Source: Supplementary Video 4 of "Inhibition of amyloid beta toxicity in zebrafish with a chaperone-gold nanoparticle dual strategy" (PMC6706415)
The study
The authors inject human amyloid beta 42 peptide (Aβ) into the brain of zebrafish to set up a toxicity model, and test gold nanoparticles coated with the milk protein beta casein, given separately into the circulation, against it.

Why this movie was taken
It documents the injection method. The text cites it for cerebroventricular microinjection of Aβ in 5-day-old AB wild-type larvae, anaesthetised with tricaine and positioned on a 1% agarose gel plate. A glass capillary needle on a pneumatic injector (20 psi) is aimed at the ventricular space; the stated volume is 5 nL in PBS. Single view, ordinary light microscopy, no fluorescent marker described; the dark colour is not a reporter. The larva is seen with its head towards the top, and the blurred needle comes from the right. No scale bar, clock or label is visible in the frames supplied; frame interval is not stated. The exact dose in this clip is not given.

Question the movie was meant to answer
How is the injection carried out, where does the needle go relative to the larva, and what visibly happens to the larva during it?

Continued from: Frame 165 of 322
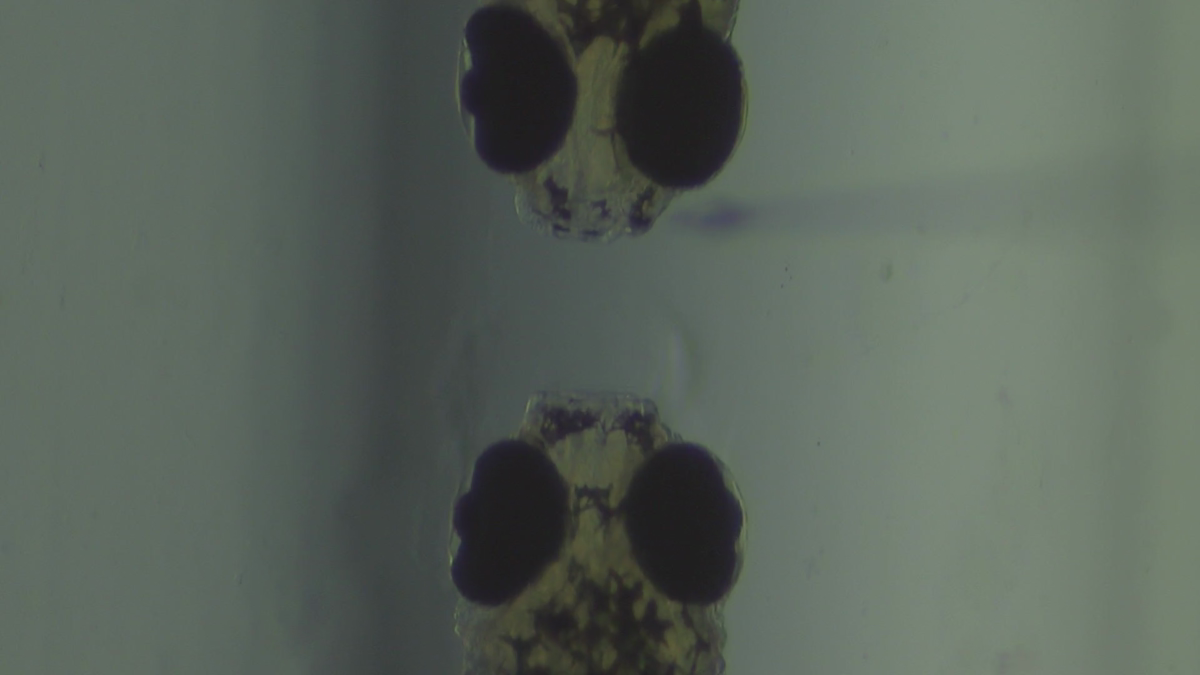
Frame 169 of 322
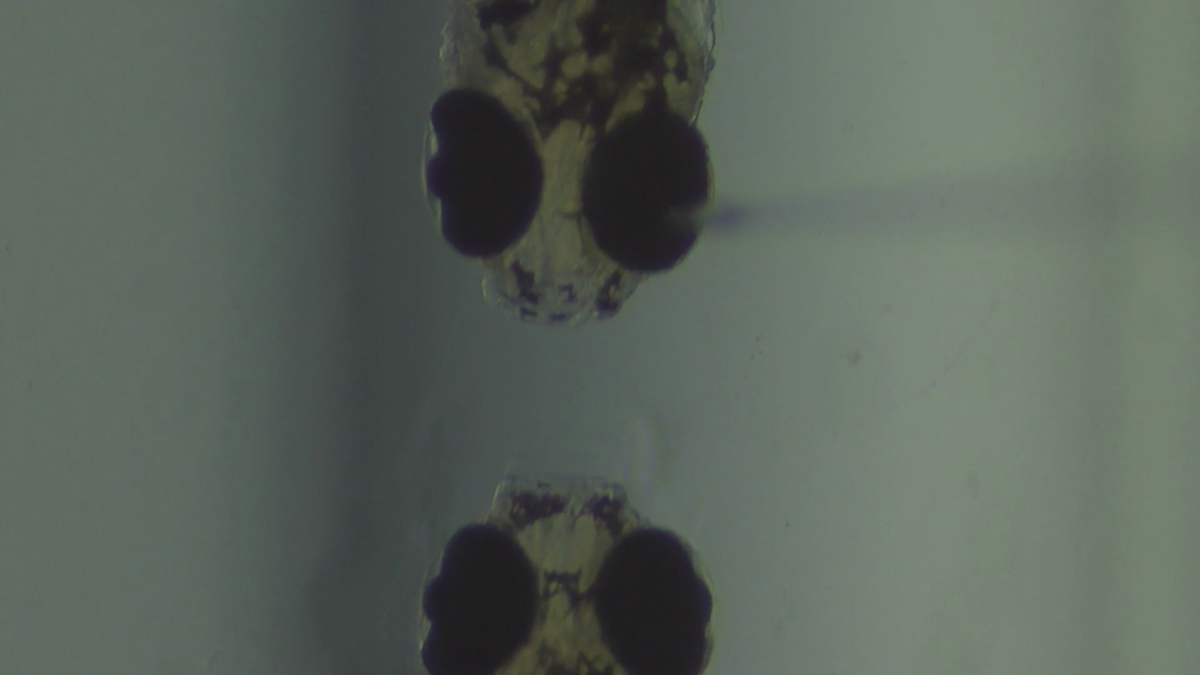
The second anaesthetised larva is carried further under the needle, bringing its left eye beneath the tip, and it is still not swimming. Both larvae shift together, tailward for the first and slightly away from the needle, matching marks on the plate. The gap between their snouts holds, with no tail-driven yaw or eye rotation.

The eye shows where the needle lies. Its retinal pigment epithelium is packed with melanin and blocks transmitted light, so a needle beneath it would be hidden. Instead a pale streak, probably light scattered by the clear glass end, crosses the dark eye, so the tip lies above it. The eye slides past without denting or turning, so there is no sign of firm contact.

The streak also extends beyond the dark shadow, so my earlier tip positions may have fallen short of the true end. The midbrain–hindbrain region has not yet reached the needle, and nothing suggests Aβ delivery to this larva.

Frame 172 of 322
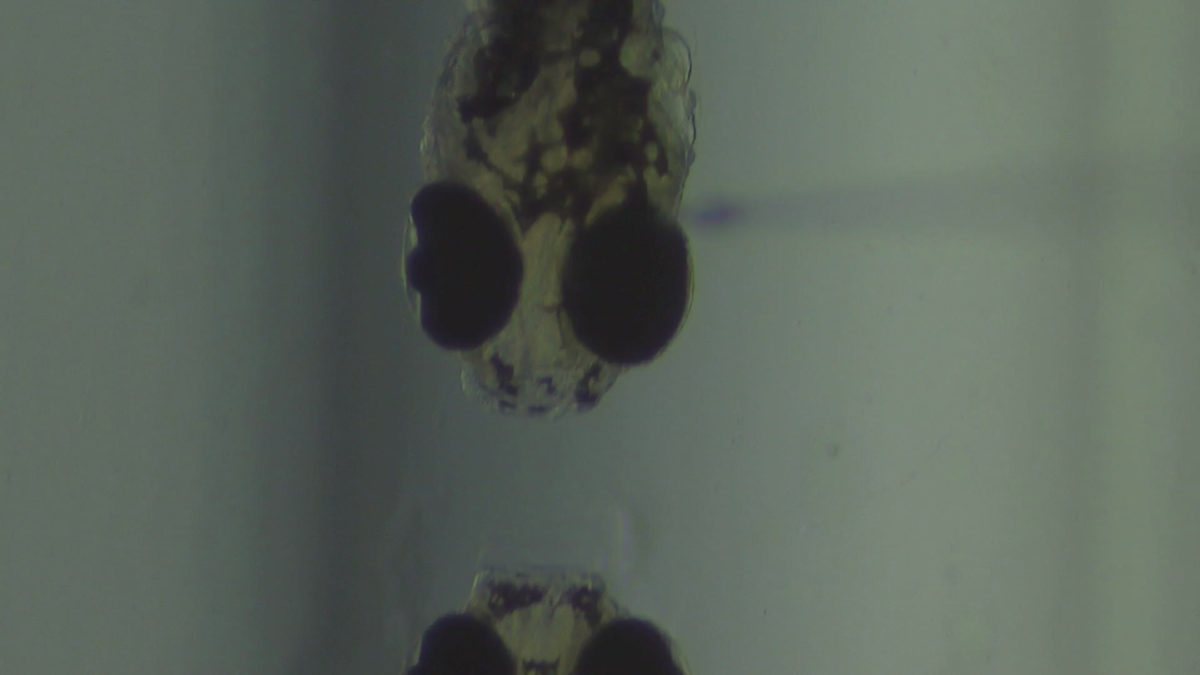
The second anaesthetised larva is carried further forward beneath the needle, which now sits beside the rear edge of its left eye, close to the level where the first larva was pressed. Both larvae move by the same amount and the gap between their snouts holds, with the largest step between frames 170 and 171. Neither shows a tail-driven yaw or an eye rotation, so they are still being moved passively.

More of the dorsal head comes into view, with melanophores over the midbrain and hindbrain and a clear rounded bulge beside the hindbrain, probably the ear region. The pale streak fades as the eye passes, which fits clear glass showing only against melanin-rich retina. The true tip may therefore lie over paler skin, unseen.

The eye outline and melanophore spacing are unchanged, so the tissue is not being loaded and there is no sign of puncture or Aβ delivery. The slowing after frame 171 probably marks final alignment toward the ventricle.

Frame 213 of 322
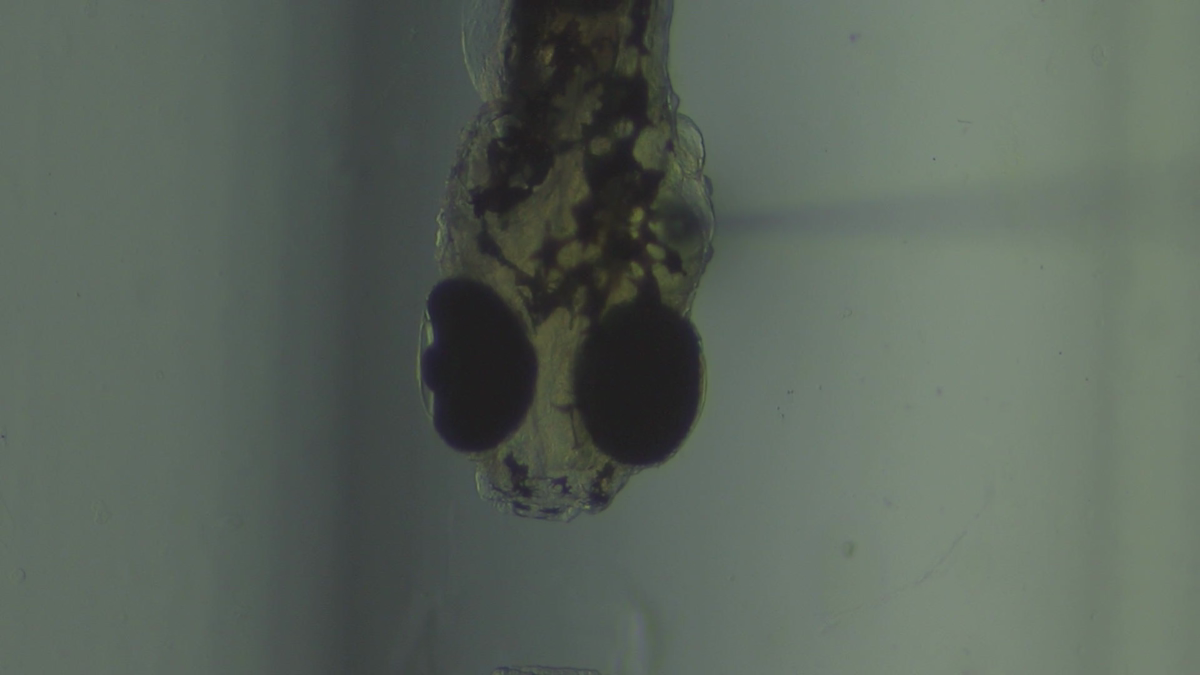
The second larva's head now comes into contact with the needle, repeating the first larva's response from its left side. The plate first carries it forward until the tissue behind its left eye, beside the midbrain–hindbrain region, lies at the tip. The slowing I noted at frame 172 was therefore not yet final alignment.

The needle overlaps the head margin at frames 193–200 with little distortion. At frame 201, within a single frame, a rounded dark spot appears there, and it persists at frame 213. The adjacent gaps between melanophores brighten while the distant pigment pattern holds, so the change is local. The head margin beside the spot swings outward by about 4% of the head's width, while the eyes and the plate stay still. An inward dent alone would not push the outline outward, so liquid gathered between the needle and the wet skin is probably bending the light, perhaps with a dimple beneath it; a small fluid-filled bulge could look similar.

The eyes and trunk neither roll nor bend at contact, consistent with tricaine anaesthesia. The site lies lateral to the midline ventricle, and neither puncture nor Aβ release is shown.

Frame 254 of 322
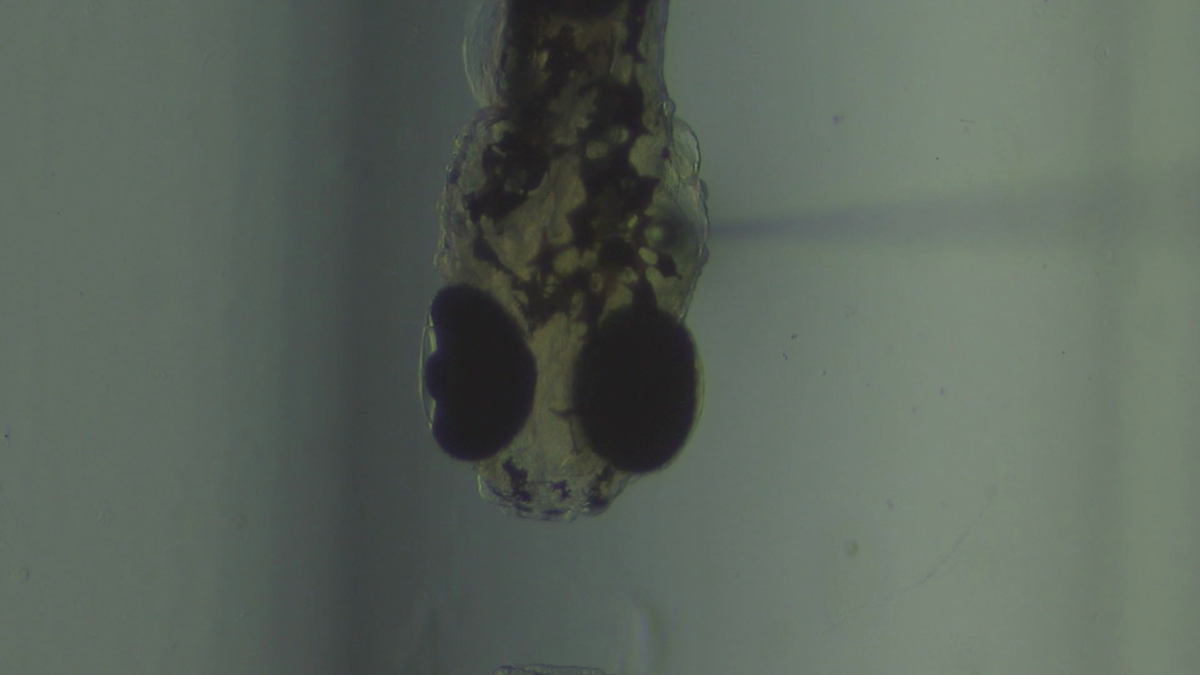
The second larva's head goes through a loading cycle, with the needle pushing harder and then partly easing off. The dark spot behind its left eye gains a bright centre by frame 224, and from frames 227–230 fine lines run from it toward the midline along the needle's own axis, before blurring again by frame 254. As in the first larva, lines that continue the needle are probably glass seen through or lying on the skin, although taut folds could also make them.

The needle-side head margin and left eye shift toward the midline until about frame 240, while the right eye's outer edge hardly moves and the eye looks about a tenth narrower. This fits a slight passive roll away from the needle, much as the first larva's far eye narrowed while it was pushed. Between frames 241 and 242 the spot and lines change abruptly, and the head then moves most of the way back by frame 254, as elastic tissue returns its strain. The partial recoil could mean that the skin has given way or that the operator has backed off.

No escape bend appears under this sustained load, again fitting tricaine. Melanophore gaps change mainly near the tip, and there is no general swelling, so ventricular entry and Aβ release remain unproven.

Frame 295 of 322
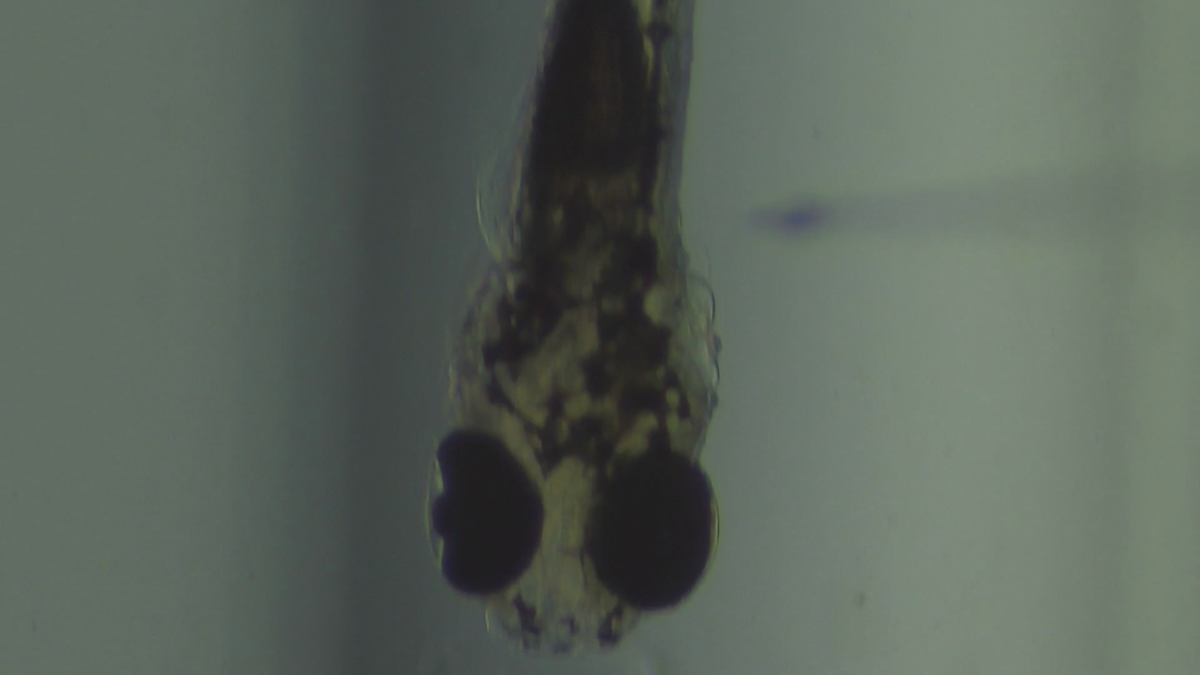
The second larva is dragged by the withdrawing needle and then springs back. The dark spot behind its left eye fluctuates until about frame 281. Between frames 283 and 285 the head is drawn toward the needle by about 9% of its width, and by frame 289 it has returned by about the same amount. At frame 286 a dark-rimmed ring lies at the head margin, and at frame 287 it sits outside the head, around the freed tip, before vanishing by 288. It is therefore not tissue but probably a drop of liquid clinging to the glass, so liquid probably made at least part of the earlier spots, and its surface tension may help to grip the head. A tip buried in tissue would pull in the same way. No wound, leak or lasting swelling is visible, although a fine puncture could close unseen.

The gap between the snouts narrows sharply by frame 288. The first larva moves exactly with a fleck on the plate, so it is being carried, not swimming, while the second does not follow the plate and is held back, sliding over it. The plate then carries the second larva head-first until the needle lies beside its trunk, without a C-bend or tail-driven yaw.

The freed tip carries a dark patch, possibly solution, adhering material or refraction in the glass. It proves neither ventricular entry nor Aβ delivery.

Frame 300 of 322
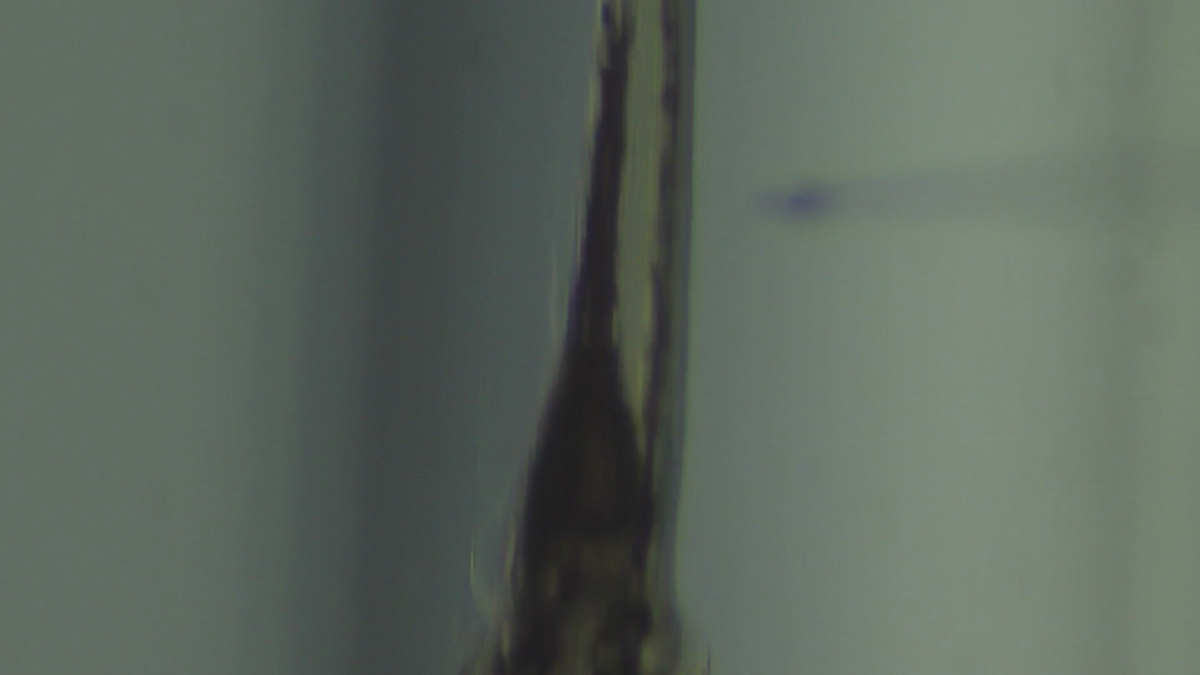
The second larva is being carried away head-first after its needle contact, with no sign of swimming. It advances in modest steps until frame 299, then in one large jump by frame 300 that takes its eyes out of view. At the start of this run a mark on the plate shifts by about the same amount as the head, so plate movement is the likely cause. The newly exposed tail stays straight. In an awake larva, waves of muscle contraction would pass along it, so this is better evidence against swimming than the head alone gave, and it fits tricaine anaesthesia.

Two melanophore stripes run along the tail with a paler band between them, probably trunk muscle. Their unequal widths suggest that the body lies partly rolled.

While the head remains in view, its pigment pattern holds and no delayed swelling or leak appears. The dark patch stays at the needle tip without visibly dispersing, so it does not show Aβ release.

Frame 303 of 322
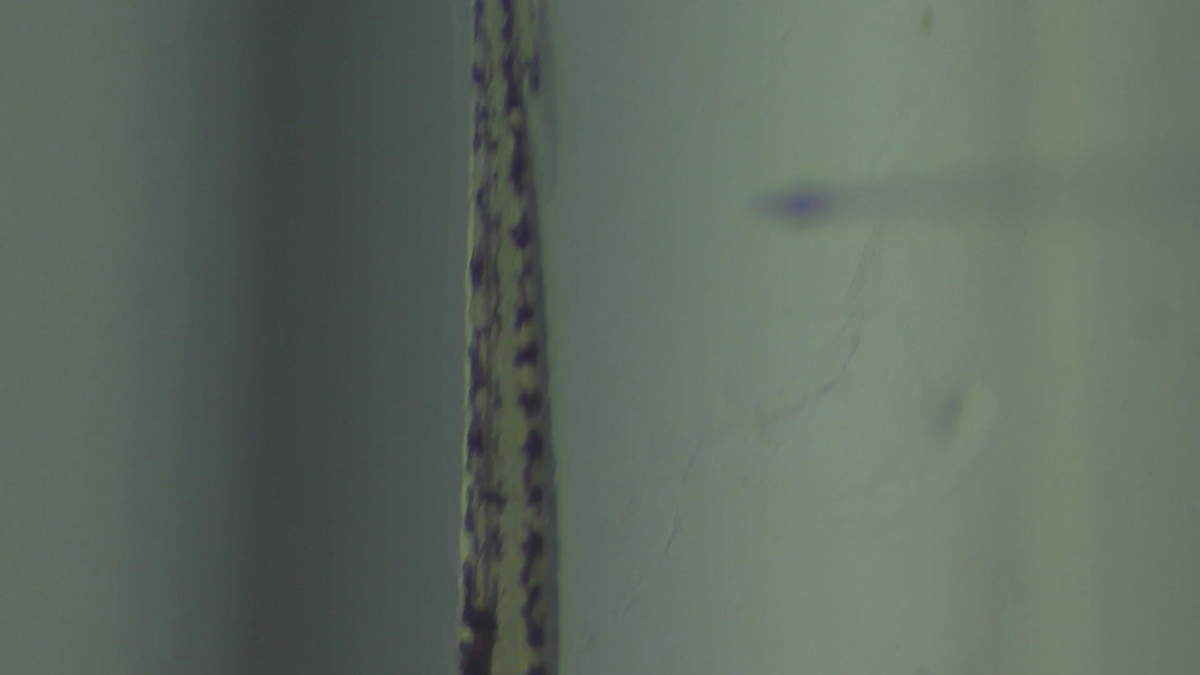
The anaesthetised second larva is still being carried head-first past the needle, and the evidence that the plate carries it is now stronger. From frames 301 to 303 a mark on the plate and the rear end of its dense dark stripe travel by similar amounts, both along the body and sideways. The body leans in the blurred frame 302 and is upright again by 303. No wave passes along the tail, so the lean is more likely distortion from fast sideways motion than a muscle-driven beat.

As the trunk leaves, the pigment behind it resolves into separate melanophores in rows along the tail, with pale muscle between. The dark trunk mass probably combines dense pigment with a gas-filled swim bladder that deflects light. The thick stripe behind it ends partway along, perhaps where the gut ends, so its greater width may partly be anatomical rather than evidence of roll, as I suggested at frame 300.

The head is out of view, so delayed swelling or leakage cannot be judged.

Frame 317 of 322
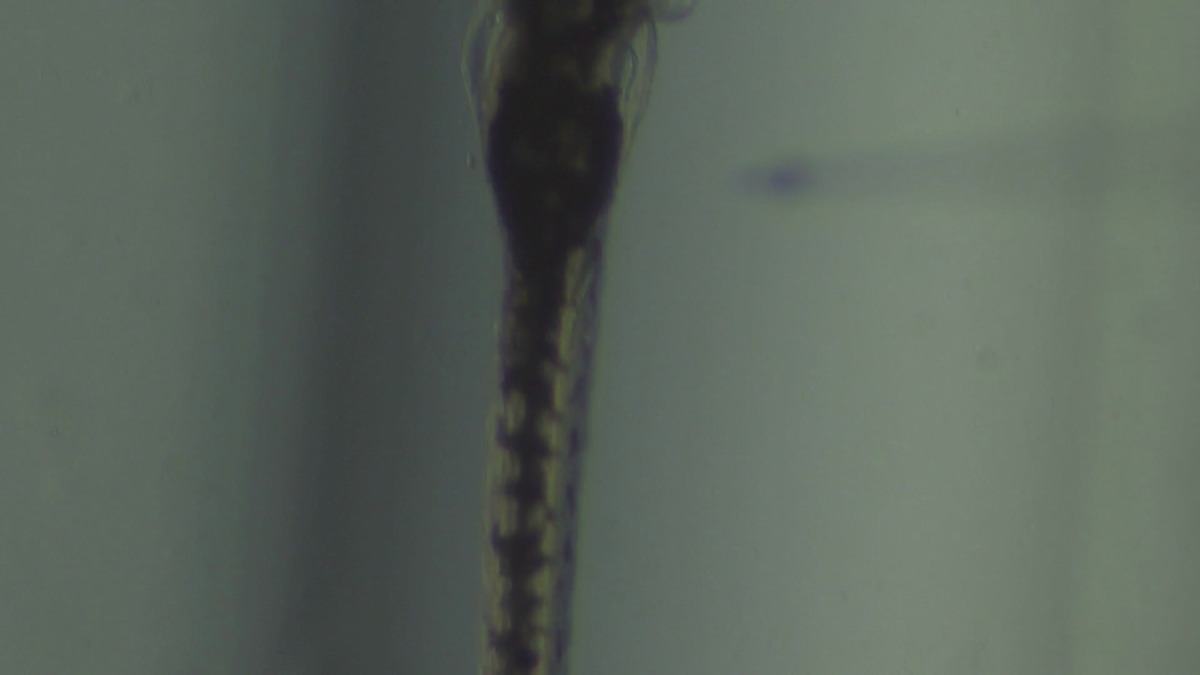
A third larva is being brought toward the needle, carried tail-first, while the second leaves. At frame 308 two tails overlap: the second larva's, with its clear fin fold spread around the tip, and a new tail pointing the opposite way. The third larva therefore faces like the first, so the needle will again approach from its right.

Its tail, dense trunk and folded pectoral fins pass in sequence. Fine streaks in the second larva's fin fold are probably actinotrichia, the collagen-based rods that stiffen the larval fin. The third larva's trunk stays nearly straight, without a visible swimming wave, and the paddle-like pectoral fins lie folded, so plate movement remains the best explanation and fits tricaine anaesthesia. The flank pigment shows more on the needle side, suggesting a slight roll before any contact.

The needle remains clear of this larva, and its dark patch has not visibly dispersed. Nothing shows Aβ release, and the second larva's later response cannot be followed.

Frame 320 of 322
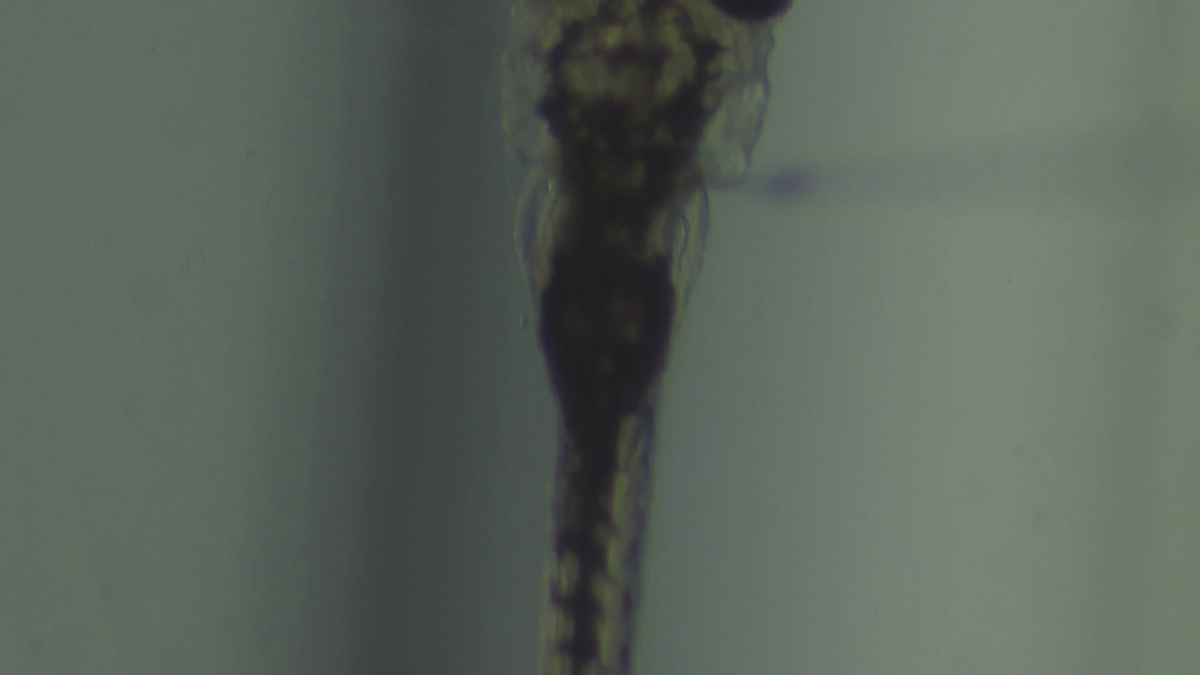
The third anaesthetised larva is being brought into line for injection, still carried passively tail-first and also toward the needle. Its trunk, folded pectoral fins and tail travel together in similar steps without a tail beat, while a shadow band on the plate shifts sideways by about the same amount, so the plate is probably carrying it.

The head now enters, with melanophores covering the hindbrain and the clear opercular and ear region bulging beside it. The right eye appears while the left remains out of view. The oblique body axis could account for this, perhaps with the slight roll suggested by the flank pigment at frame 317.

The needle tip lies close to the rear edge of that right-hand bulge, level with the back of the head and behind the site pressed in the first larva. The bulge keeps a smooth outline without a dimple, so loading has not begun. The dark patch stays in the tip, and nothing indicates Aβ delivery.

